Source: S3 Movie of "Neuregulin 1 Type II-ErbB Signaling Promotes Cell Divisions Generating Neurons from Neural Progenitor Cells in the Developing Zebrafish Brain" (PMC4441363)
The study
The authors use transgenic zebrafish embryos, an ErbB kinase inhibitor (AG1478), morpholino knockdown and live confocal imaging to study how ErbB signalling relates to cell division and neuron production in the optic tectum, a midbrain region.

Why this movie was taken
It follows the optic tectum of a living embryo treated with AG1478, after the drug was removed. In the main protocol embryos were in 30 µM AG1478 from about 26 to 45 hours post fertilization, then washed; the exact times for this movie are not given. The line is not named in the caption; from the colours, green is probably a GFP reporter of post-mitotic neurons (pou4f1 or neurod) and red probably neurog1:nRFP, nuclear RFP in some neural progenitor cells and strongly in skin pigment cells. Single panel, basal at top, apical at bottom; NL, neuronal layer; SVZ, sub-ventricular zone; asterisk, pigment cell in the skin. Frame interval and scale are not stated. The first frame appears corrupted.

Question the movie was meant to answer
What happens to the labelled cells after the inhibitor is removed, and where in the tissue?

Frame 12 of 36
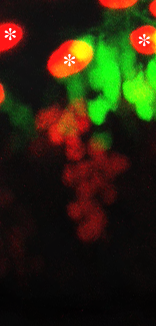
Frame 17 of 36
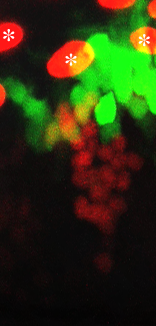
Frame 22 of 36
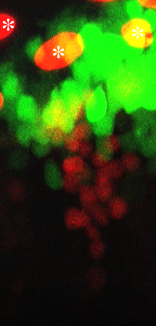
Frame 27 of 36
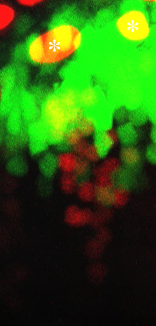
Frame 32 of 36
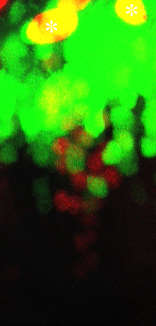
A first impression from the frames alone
A nucleus moves apically out of the column, pauses for about nine frames, and divides without reaching the ventricle. Frames: the tip nucleus stretches out at 13-14, travels apically until about 19, roughly holds its place, then divides at 28-29. Established knowledge: in the zebrafish retina a rapid apical movement leads into mitosis at the surface. Inference: this could be a separate mode, such as a progenitor leaving a differentiating niche and completing S or G2 phase in the SVZ. Tissue stretch and residual inhibitor effects are alternatives.

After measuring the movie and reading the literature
A nucleus slides inward, waits, then divides
In one zebrafish embryo recovering from a drug, one progenitor nucleus moves towards the inner brain surface, waits about nine to ten frames and divides, but the movie cannot show whether it stopped short of that surface, and other movies of the study show similar steps.

What the movie cannot show comes first. The reader said the nucleus divided without reaching the ventricle. The apical surface can be placed from a dark background line only in frames 8-17, weakly to 20; in frames 21-29, including the division, the same test finds no line. It had been moving towards the bottom of the frame, from y 305-309 to about 313-320, so I extrapolate it to y 320 or lower. No membrane, cell-cycle or ventricular marker exists here, so attachment and phase are untested.

What is seen is real, in one nucleus of one embryo. From frame 14 it travels about two nuclear diameters inward in four frames, stays near y 270-281 for nine to ten frames, then forms a plate at 28 and two plates at 29. The competing candidate is never nearer than 24 px, and the column shifts about 1 px meanwhile, so this is not drift or a swap. Three nuclei leave the tip; one divides by frame 36 and two do not, which speaks against a regular programme of leaving and dividing.

If the extrapolation holds, the cell edge was at least 35 px, about two nuclear diameters, from the surface. In S4 an apical mitosis touches its line. Against this, the nucleus dims and brightens, allowing a change of depth, and the paper draws its VZ several nuclei thick (Fig 2F), so the authors might well have counted this mitosis as ventricular.

The ordinary reading is enough. In undrugged S2 a progenitor moves apically over frames 55-59 and divides at about 68-71, a wait of about two hours, although a second nucleus overlaps it. In S5 a progenitor divides about three cell diameters from the line and leaves its daughters in the SVZ. SVZ mitoses recover after washout (Fig 3). Yet none of four movies opened shows the entire sequence. Whether residual inhibitor prolonged the wait cannot be tested, because no control movie uses this line.

The paper cites S3 for neuron accumulation only. The nearest paper opened, PMC5356445, already filmed zebrafish progenitors dividing subapically, attached and detached, in the telencephalon; PMC2791877 describes short apical moves before retinal mitosis. What is left is one tectal example combining move, pause and perhaps sub-apical division. I call it a single new case of a known kind, of low interest. A membrane label with PCNA or FUCCI, and a ventricle kept in frame, would settle it.

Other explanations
(1) Mitosis at or beside the true local surface (about 35%). For: innermost labelled nucleus; plates separate nearly parallel to the surface; line not found in f21-29; same order in S2. Also, the paper draws the VZ several nuclei thick (Fig 2F), so by its own boundary this could be a VZ mitosis even with a gap. Against: in S4 the apical mitosis abuts the line (cell bottom y about 238, line 241-245), while here the extrapolated gap is >=35 px from an estimated cell edge.
(2) Distinct mode: leaving a differentiating niche to complete S/G2 in the SVZ (about 8%). For: move and mitosis separated by the pause. Against: no phase or attachment data; n=1; 0 of 2 followers divide by f36.
(3) Residual inhibitor effect (about 5%). Untestable: no control in this line. Against: similar wait in undrugged S2.
(4) Drift, stretch or identity swap (about 2%): disfavoured by checks.

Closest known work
Nearest opened: PMC5356445 (passages), zebrafish non-apical progenitors in spinal cord, hindbrain and telencephalon, non-apical meaning at least one nuclear distance from the surface; in the telencephalon one progenitor kept its apical attachment and one detached and divided subapically. Same: filmed subapical mitosis. Different: not tectum, no washout, no pause in the passages read.
PMC2791877 (passages): zebrafish retina, persistent apical moves in G2 lasting 5-30 min (mean 14) before mitosis. Same: apical move before division. Different: here a nine-to-ten-frame pause lies between.
PMC4441363 (source, opened): each component shown separately in S2, S4, S5.
PMC11659106, PMC5931692, PMC7538155: search openings only, not opened.
Left as new: only the combination, in one tectal cell after ErbB washout, and only if the surface was not reached.

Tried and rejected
Drift (column registration, <=1.2 px in y to f26); identity swap (second candidate >=24 px away); duplicate frames (none); two divisions (one; the others are followers); apical surface by steepest background fall per frame (too noisy); grouped background minimum with a rise below it: finds the line in f8-17, fails in f21-29, while a minimum search finds the visible line in S4 and early S5 (S5 late frames also weak). Tracking dim neighbours to the left: unusable. Automatic S2 track: merges two nuclei near the surface from f58.

